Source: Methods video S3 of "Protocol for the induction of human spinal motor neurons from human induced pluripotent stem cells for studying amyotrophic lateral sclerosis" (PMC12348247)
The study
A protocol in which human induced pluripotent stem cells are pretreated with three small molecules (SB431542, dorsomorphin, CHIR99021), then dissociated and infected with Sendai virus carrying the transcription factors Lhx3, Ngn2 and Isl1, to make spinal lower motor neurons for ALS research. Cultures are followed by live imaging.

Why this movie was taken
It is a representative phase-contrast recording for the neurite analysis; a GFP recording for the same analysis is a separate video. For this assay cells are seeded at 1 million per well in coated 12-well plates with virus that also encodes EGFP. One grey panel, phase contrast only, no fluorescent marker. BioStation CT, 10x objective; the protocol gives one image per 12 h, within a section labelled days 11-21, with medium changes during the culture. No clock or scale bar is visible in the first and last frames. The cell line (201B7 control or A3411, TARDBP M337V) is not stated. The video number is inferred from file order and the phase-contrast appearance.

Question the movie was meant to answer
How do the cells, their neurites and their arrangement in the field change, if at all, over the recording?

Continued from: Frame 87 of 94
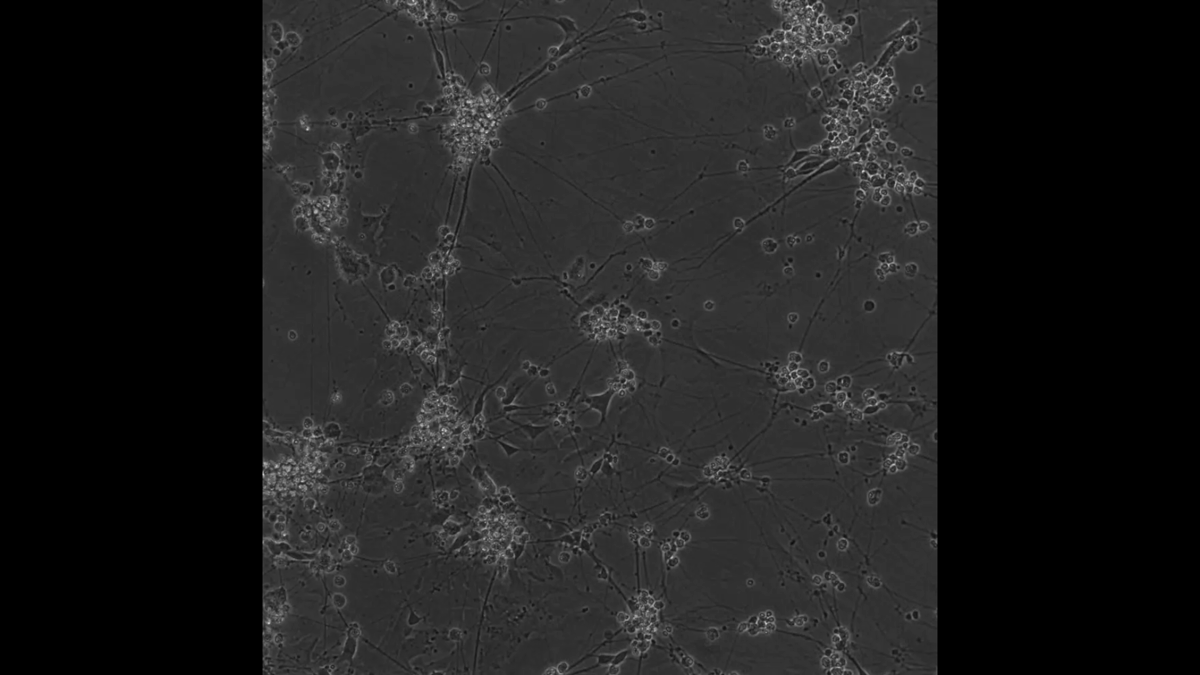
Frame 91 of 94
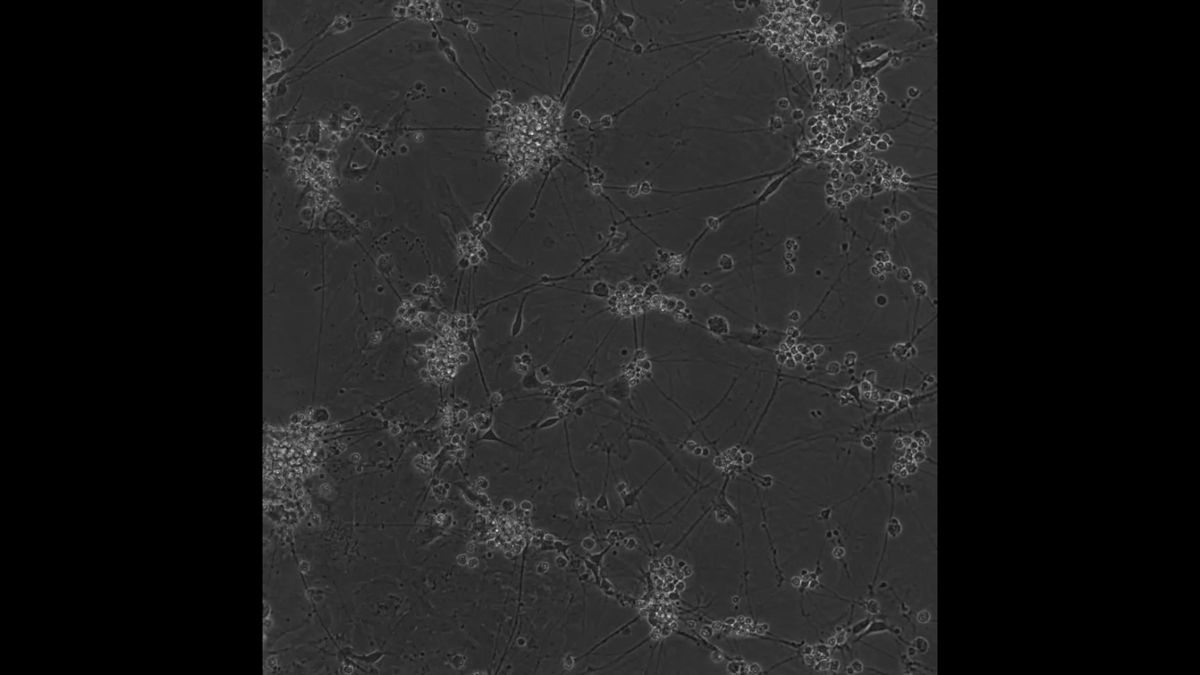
The neurons are drawing the upper ball and the column clump below it closer together, within one image change of about 12 h. The ball has moved toward the upper-right cluster, so its steadiness in my last note was temporary, and the clump has climbed toward it, leaving thinner strands, scattered somata and a star-shaped cell behind. The somata on the bundle between them have gathered into a knot. Probably tension along these neurites moves weakly attached somata, while better-spread cells keep their grip.

The fibres at the central junction now form a thicker, continuous cable reaching the risen clump, probably by bundling. A bipolar cell has appeared with its process reaching up to this cable; it may have migrated in or been uncovered. The upper-right bridge has bent and carries a spindle-shaped soma, so its route has changed too.

Several small groups on the right shift only slightly and unequally, so the larger movements are real rearrangements. Clusters are still changing partners late in the recording, with no settled layout.

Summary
Human iPS cells driven by Lhx3, Ngn2 and Isl1 take neuronal shape and organise into clusters of rounded cells and somata joined by neurites. Times assume 12 h between distinct images, 22 in all, about 10.5 days; no clock is visible, and still stretches are repeated images. At the start, spindle-shaped, multipolar and flat cells form loose groups with some long processes. Within about a day (frame 10), many cells have gathered into compact clusters, and by about day 3 (frame 27) long neurites bridge them. Fine neurites spread over the open substrate until about day 4.5 (frame 40). Clusters repeatedly tighten, stretch into chains, split and merge; a central contact near day 6.5 (frame 57) parts by the next image. Links straighten, bend, bundle or vanish. Rearrangement continues at about day 10.5 (frame 91), while nearby isolated cells often move little, favouring local movement over field drift. Probably cell adhesion competes with substrate grip and neurite tension, while growth cones add or lose links. None of these forces was measured.

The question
Yes, all three change. Scattered, often spread cells give way mainly to rounded, phase-bright cells in clusters (frames 1 and 27). Neurites become longer and more numerous, including straight bundles (frames 27, 48 and 91), but individual links often disappear. The companion EGFP recording shows the same field: its detected neurite length rises about 2 to 2.5-fold from day 1 to day 4.5, then falls by roughly a quarter to a third by the end. Fine lines in phase contrast rise by about 30% from day 1 to day 4.5 and show no matching late fall, so reporter fading, loss of labelled neurons and neurite loss remain possible. Arrangement shifts early from loose groups to clusters, then keeps changing without settling (frames 48, 65 and 91). The 12 h interval usually cannot separate growth from stretching, or retraction from detachment. Motor neuron identity, synapses, viability and any effect of the TARDBP mutation remain untested.

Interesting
First, neurite routes outlast the cells along them (frames 44–48, 65–70 and 78). Only about a fifth to a third of the detected rounded cells overlie clear EGFP, and several clusters sit where labelled neurites cross without a clear labelled soma. Rounded cells may therefore gather on, or move along, neurites belonging to cells elsewhere. I am fairly confident of the pattern, less so of the mechanism or the rounded cells' identity and health. A viability dye, nuclear label and TUBB3 staining, with imaging every 10–20 minutes, would test it.

Second, clusters compact and loosen repeatedly, and neurites straighten or bend as clusters move (frames 52, 82 and 87). Tension probably helps shape the network, as proposed for other neuronal cultures (PMC3222678), so measured neurite length may include stretching. Bundling probably reflects adhesion between shafts, which tension opposes in other neurons (PMC5478281); one cable formed and then loosened into strands (frames 57 and 61). I am moderately confident. Laser-cutting single bundles, inhibiting myosin or strengthening the coating should alter cluster movement if so.

Third, flat or star-shaped cells repeatedly appear where rounded cells clear (frames 61, 82 and 87). At frame 87 some carry bright EGFP and others do not, so they are probably a mixture of well-spread transduced cells and unconverted or weakly expressing ones. An earlier Sendai protocol left most cells non-neuronal (PMC5363292). My confidence is moderate that they are mixed and low that they anchor the network. Staining for SOX2, GFAP, TUBB3 and HB9, with reporter-based tracking and selective ablation, would test this.

